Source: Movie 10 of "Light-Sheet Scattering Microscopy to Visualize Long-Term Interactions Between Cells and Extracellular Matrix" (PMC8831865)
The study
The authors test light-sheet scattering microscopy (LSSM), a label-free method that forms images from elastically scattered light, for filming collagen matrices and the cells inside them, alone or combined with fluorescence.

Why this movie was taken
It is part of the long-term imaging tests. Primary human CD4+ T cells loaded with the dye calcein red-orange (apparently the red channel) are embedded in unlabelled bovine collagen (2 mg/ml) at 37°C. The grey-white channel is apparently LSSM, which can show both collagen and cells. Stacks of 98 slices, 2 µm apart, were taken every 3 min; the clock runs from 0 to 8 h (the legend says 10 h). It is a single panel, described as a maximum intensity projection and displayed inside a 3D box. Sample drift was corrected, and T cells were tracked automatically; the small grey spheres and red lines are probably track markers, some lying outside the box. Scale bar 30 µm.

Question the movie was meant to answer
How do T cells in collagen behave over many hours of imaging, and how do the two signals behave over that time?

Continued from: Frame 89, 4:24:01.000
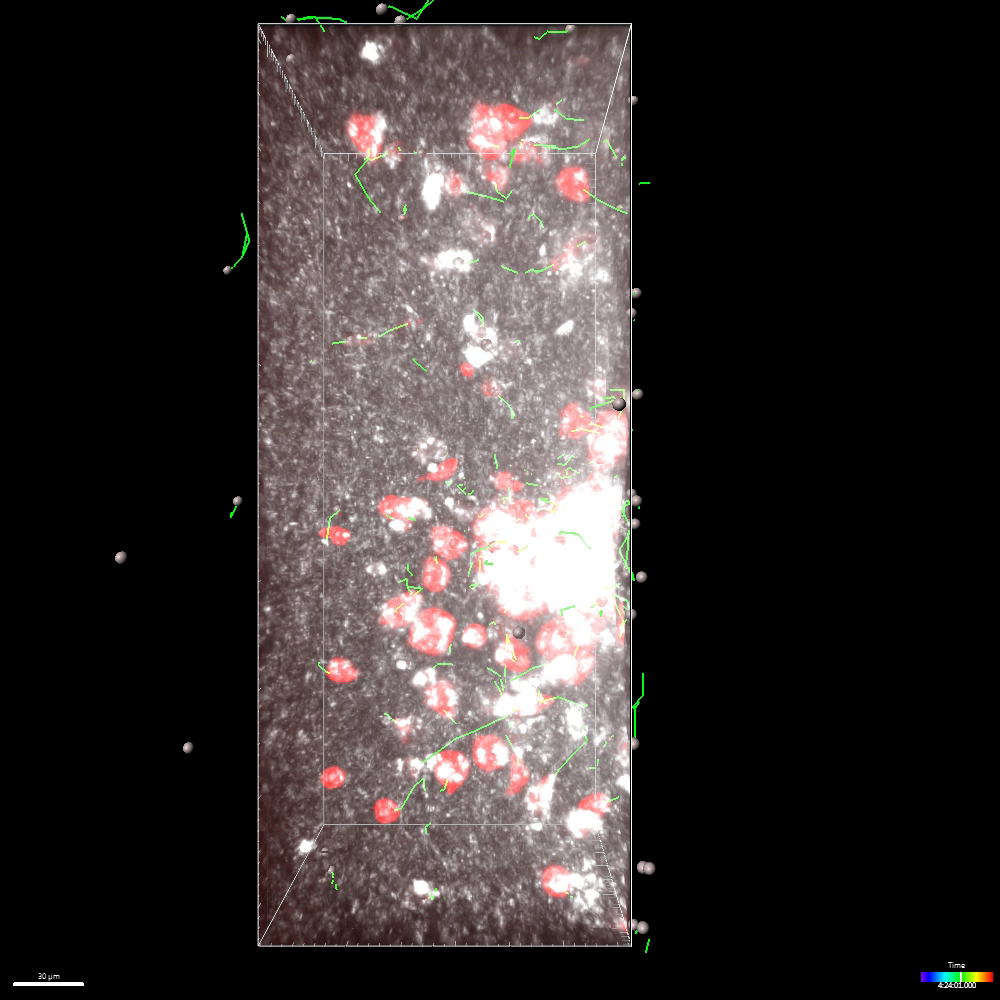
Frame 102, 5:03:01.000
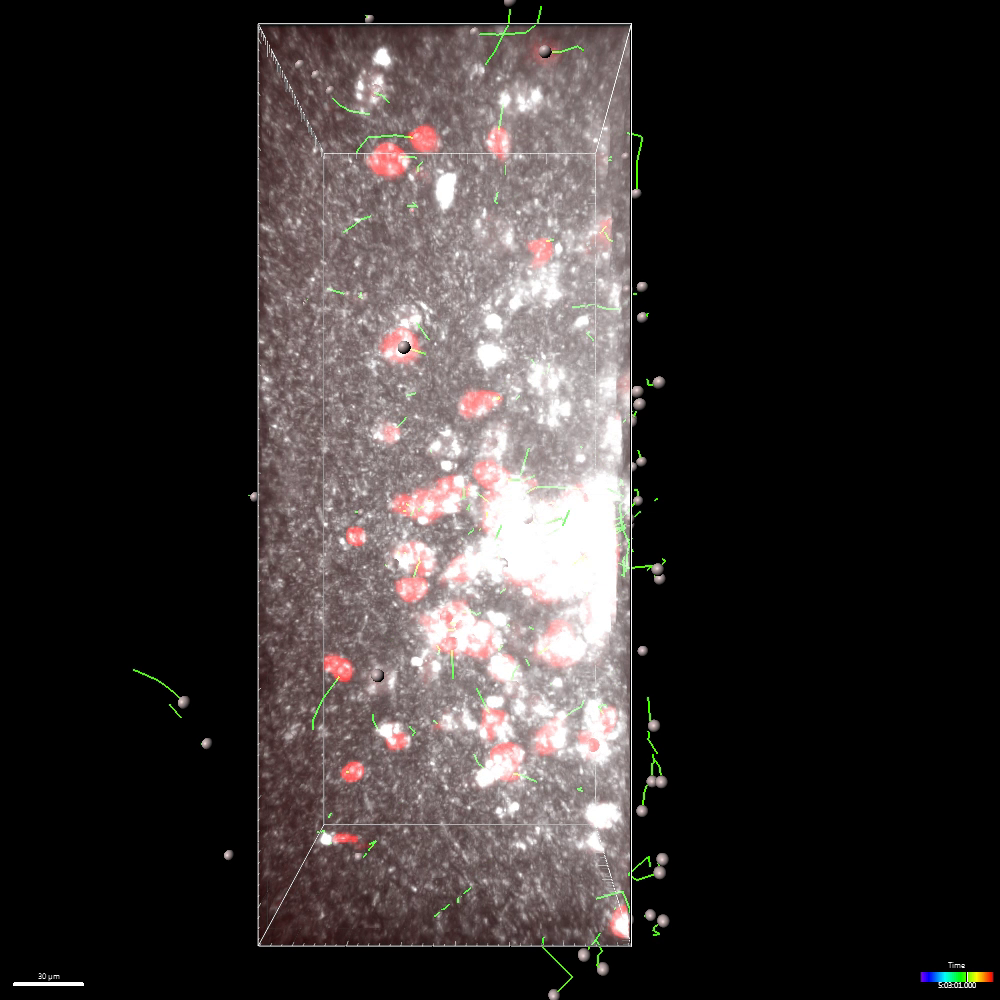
The unusually persistent T cell now gives up its straight course. In the upper gel it continues only about 10 µm, then backs up by roughly 20 µm by 4:45 beside granular neighbours. By about 5:00 it lies against another bright cell, so the two can no longer be told apart with confidence.

A different T cell, below the aggregate, touches a small round cell at about 4:36, turns and crawls roughly 40 µm upward by 5:03 (about 2 µm/min); identities are briefly ambiguous at contact. It ends almost where another cell had been, because that cell has meanwhile crawled away. The small round cell moves only 8–9 µm, matching a calcein-free scatterer nearby, so it is simply carried by the slowly drifting gel.

Other T cells regroup: outer cells below the aggregate join into a cluster by about 4:45 that persists, through adhesion or overlap. One flank cell leaves and travels about 40 µm against the drift, while its larger neighbour disappears. Granular, dye-poor scatter increases above the aggregate, possibly debris or dye-depleted cells.

Lower down, a calcein-bright cell shrinks to a sliver within 9 min, more consistent with exit than gradual dye leakage. Most remaining crawlers retain calcein.

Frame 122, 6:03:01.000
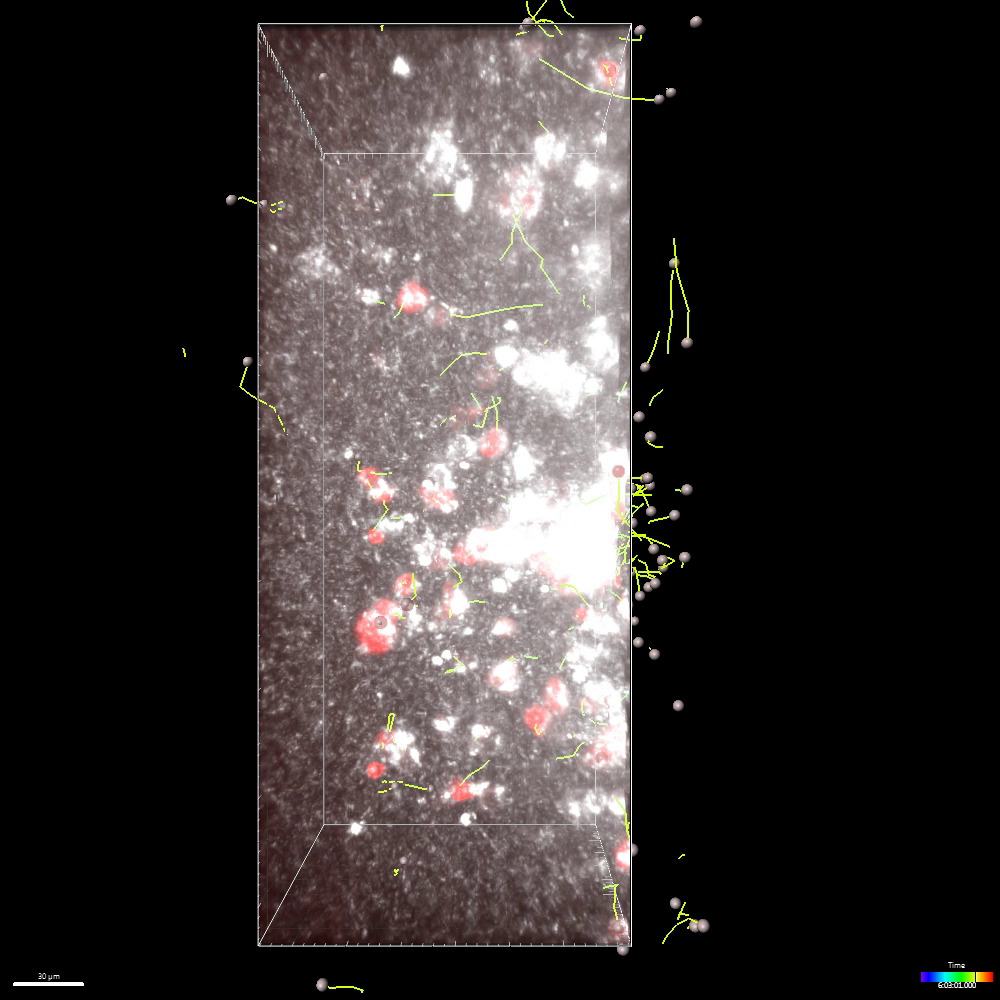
T cells now split more clearly into dye-retaining crawlers and granular, scatter-rich bodies with little calcein, which have become prominent above the aggregate. Dye leakage, death or accumulating debris could explain these bodies. Uniform bleaching alone cannot, because two small round cells stay bright, but bright scatter may mask dye. One faintly calcein-positive granular body apparently moves about 20 µm in the last 6 min, so low dye again does not prove death.

Some loss of calcein is emigration. Two large bright cells in the upper gel crawl sideways at roughly 1–3 µm/min and are cut off at the volume's face, one by 5:36 and the other near 5:57; the second may be the formerly persistent cell. The lower crawler that had touched the round cell covers another 15–20 µm by about 5:12, then probably leaves too. The gel's sideways drift adds passive loss: track markers collect just outside the side face level with the aggregate, so part of the aggregate is probably carried out of view.

Below the aggregate, a large, probably multicellular body moves about 27 µm outward against a 7–13 µm gel drift, while the neighbouring chain breaks up. The small round cells move only about 10 µm, so they are carried passively.

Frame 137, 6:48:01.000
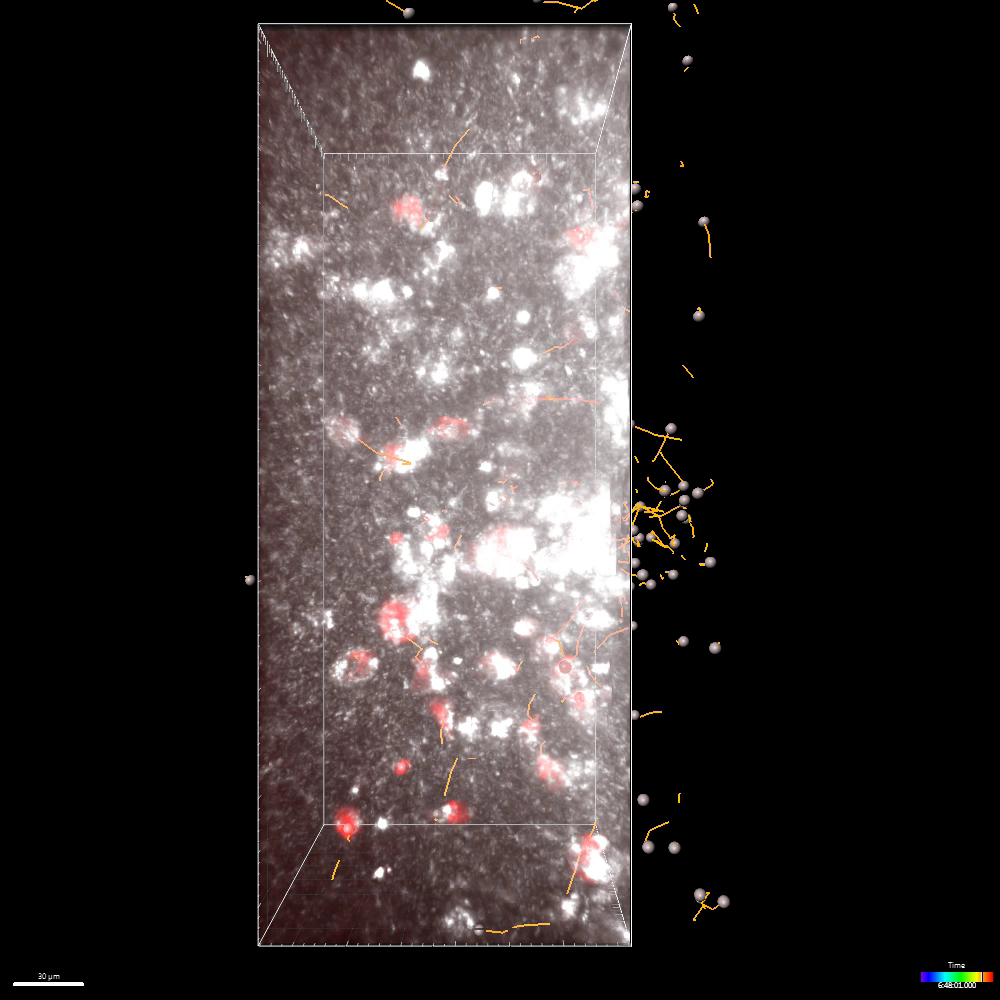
The T cells' large outer body below the aggregate proves to be at least two cells. It stretches by about 6:21, and by 6:36 one cell stands clear, moving against the drift. That cell then shows granular scatter with patchy calcein at its margin. The larger part shifts only about 8 µm, no more than nearby calcein-free scatterers (9–11 µm), so it has probably stopped crawling and is carried by the gel.

Other cells stay motile. A calcein-bright cell appears at the lower face, where a track marker had preceded it, and crawls about 25 µm inward (roughly 2 µm/min), favouring entry. Nearby, one calcein-bright body resolves into two cells that move apart, while higher up another cell travels nearly 40 µm across the drift.

The aggregate's narrow tip fragments, and calcein-poor granular material gathers between it and the large body. Debris, dying cells or dye-depleted cells could explain this. The two small round cells remain bright, again arguing against uniform bleaching.

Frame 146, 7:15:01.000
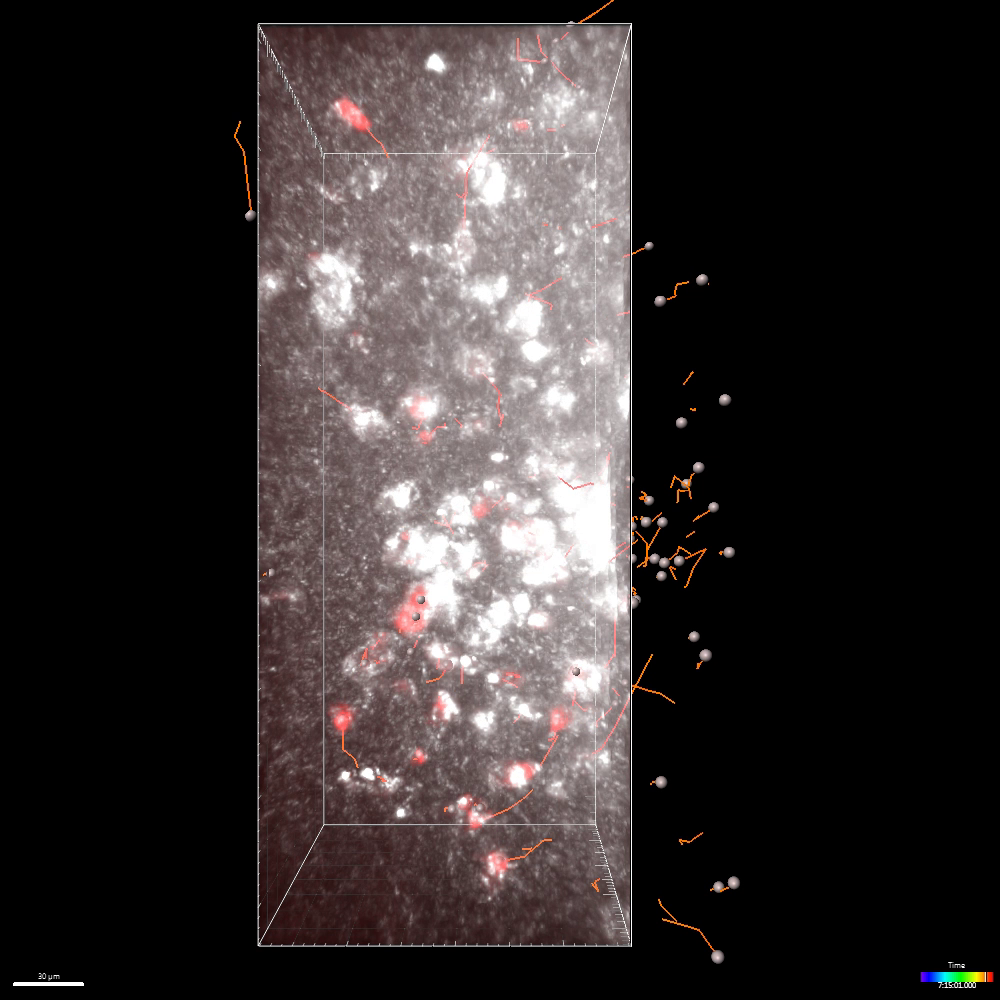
Calcein-retaining T cells are still crawling after seven hours, while granular, dye-poor bodies become more prominent. In the upper gel, one bright cell travels about 48 µm in 27 min (roughly 2 µm/min) and ends elongated; another near the lower face covers about 45 µm, fastest around 7:00. Below the aggregate, a third apparently moves about 45 µm outward against the drift. Calcein-free scatterers shift only 5–8 µm, so these movements are active. Granular scatter gathers behind the lower-face cell, perhaps dragged debris, shed material or a dye-poor follower.

The cell that separated from the outer body by 6:36 now moves only about 8 µm with the gel, and its calcein fades to traces around a granular oval. Stalling plus dye loss suggests failing viability, though scatter could mask dye. Its calcein-bright neighbour is also carried passively, so immobility alone does not mean death.

The aggregate's outward part loosens into separate granular bodies, probably from failing contacts or debris spreading. A large cell at the lower face disappears after 7:09, its fate uncertain.

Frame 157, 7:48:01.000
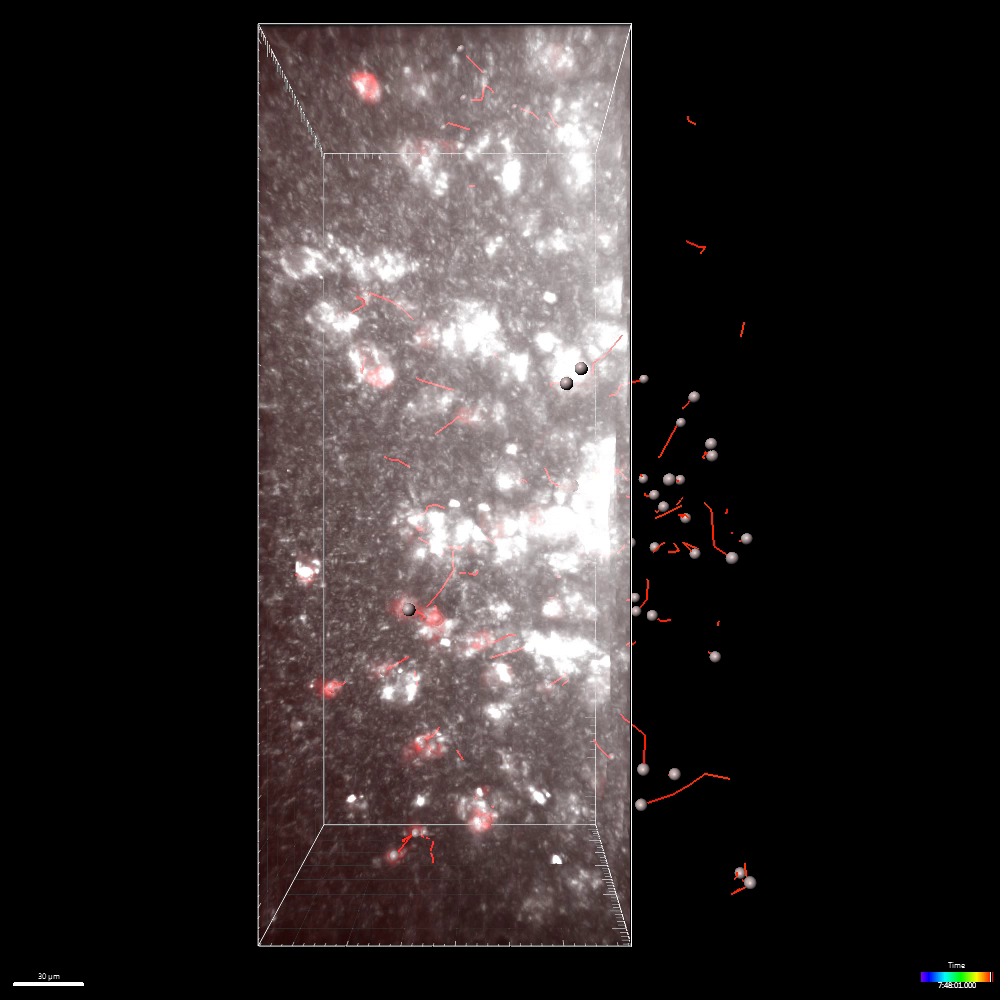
Loss of calcein and loss of shape change again prove to be separate in these T cells. In the upper gel, a dye-poor granular group spreads into an arc by 7:24, compacts by 7:33, then spreads sideways again by 7:45. Steady drift or inert debris would not readily do this, so it probably contains live cells whose dye has leaked or is masked by scatter, although changing overlap could contribute.

Crawling otherwise slows. The bright upper cell rounds up and covers only about 13 µm in 33 min, some of it probably drift, and the crawler that had come in from the lower face covers only about 15 µm. A calcein-retaining cell above the aggregate tapers by 7:33 and moves roughly 25 µm in all, then rounds, leaving patchy calcein around granular scatter: a stalled, possibly stressed cell.

The supposedly passive outer body elongates, compacts by 7:39 and resolves into two calcein-bright lobes by 7:48, so it had stalled rather than lost contractility. The aggregate shrinks as its outward part disperses and as the drifting gel probably carries more of it across the side face, where track markers remain clustered. Dense scatter gathers farther out, perhaps detached cells or debris.

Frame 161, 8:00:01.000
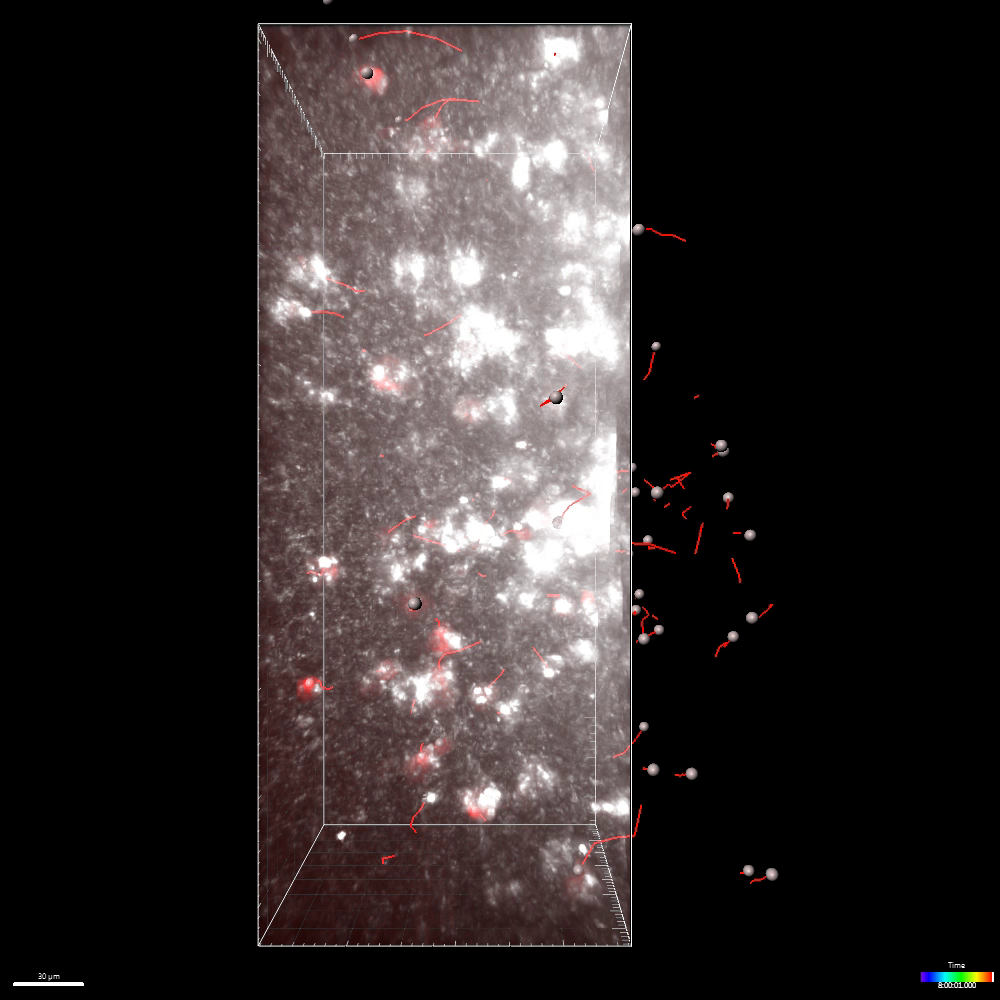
Living T cells persist to the end of the recording: calcein-bright area is only about a twentieth of its first-hour level, but several cells that retain dye still move. A track marker leads inward across the side face, and a faintly calcein-positive body lies beside it near the bottom by 8:00, suggesting entry at about 3 µm/min in projection. Nearby, another calcein-bright cell disappears after 7:51, probably by exit.

Two compact calcein-positive cells at the outer side shift about 8 µm in opposite directions while calcein-free scatterers drift about 4 µm. The one moving against the drift is the crawler that had come in from the lower face, so it has slowed without stopping. The outer body's inner lobe stretches by 7:54, then compacts about 11 µm farther out; the other fades to a halo around its marker, perhaps leaving through the near face.

The dye-poor arc separates into rounded bodies by 7:57, favouring several loosely associated cells over one deforming cell, though debris remains possible. Scatter thus outlasts calcein labelling but cannot alone establish viability. Dense scatter below the aggregate also disperses.

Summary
Primary T cells crawl through collagen probably by amoeboid movement, pushing protrusions into pores and contracting the rear. Embedded largely as one aggregate, they first moved mostly passively: the gel or sample shifted until 0:15 and swung back abruptly by 0:18. From 0:33 the gel moved only slowly, and cells left the aggregate's margins actively, usually at 2–4 µm/min in projection, with bursts near 6 µm/min. Motile CD4+ T cells averaged 5.6 µm/min in other dense collagen (PMC6514199). Departing cells rounded, stretched, forked or reversed. Others arrived or rejoined, so contacts were mostly reversible, although projection can mimic contact. Apparent groups formed and broke up (0:57–3:03), while the core stayed cohesive longer.

Slow sideways drift added up to roughly 50–60 µm by 8:00. It probably carried part of the aggregate across the side face, where track markers collected from about 5:00, so the aggregate's late shrinkage is not only dispersal. Dye-poor granular bodies were prominent from about 5:03, and by 7:48 crawling had generally slowed. By 8:00 few cells retained calcein, yet some still moved. Losses combined exit, passive removal, dye leakage, death and masking by scatter; their shares are unknown.

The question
The movie answers this partly. T-cell behaviour is clear for hours: departures (0:33, 0:45), brief encounters (1:21–1:51), an unusually persistent run of about 80 µm (3:54–4:24) and crawling beyond seven hours (7:15). The whole course of individual cells is not clear, because cells cross the volume's faces, overlap, and sometimes lose identity.

Calcein-bright area is steady for about 75 min, falls to roughly 60% by 2:21, a quarter by 5:00 and a twentieth by 8:00. Bleaching alone does not explain this, because a small round cell keeps nearly the same calcein brightness from 2:24 to 4:30. Scattering from the gel rises about eightfold in the first three hours, levels off, and falls slightly after about 7:00. Its fibre texture is sharpest near 2:20 and then weakens, so the late brightness is increasingly diffuse haze. Scattering outlasts the dye, but hides cell boundaries late and cannot establish viability. These values depend on unknown display settings.

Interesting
1. Contact seems to delay T cells more than collagen does: cells pause at neighbours, then leave (0:45, 1:21–1:51). Short-lived integrin adhesion could set dispersal rate. Moderate confidence. Test by blocking LFA-1 or ICAM-1, adding a membrane label, and measuring contact times in 3D.

2. Low calcein does not mean death. One granular cell loses most of its dye between 2:12 and 2:51 yet travels about 40 µm from 2:39, and a dye-poor group changes shape (7:24–7:45). Some granular bodies are therefore probably living cells that lost or exported dye; others may be dying cells or debris. Test with a genetic reporter, a membrane-impermeant death dye, annexin V, and unilluminated controls for phototoxicity.

3. Gel scatter rises mostly before 3 h. The gel may still have been polymerizing, but haze spreading from the aggregate or display scaling could contribute; in a companion film of K562 cells in bovine collagen, background rises only about 1.5-fold. Local traction on fibres is not established: fibres left by one crawler (0:45) do not dim, and the bright patch at 1:51 is made of puncta. Test with cell-free gels at fixed settings, then traction mapping with beads and myosin II inhibition.

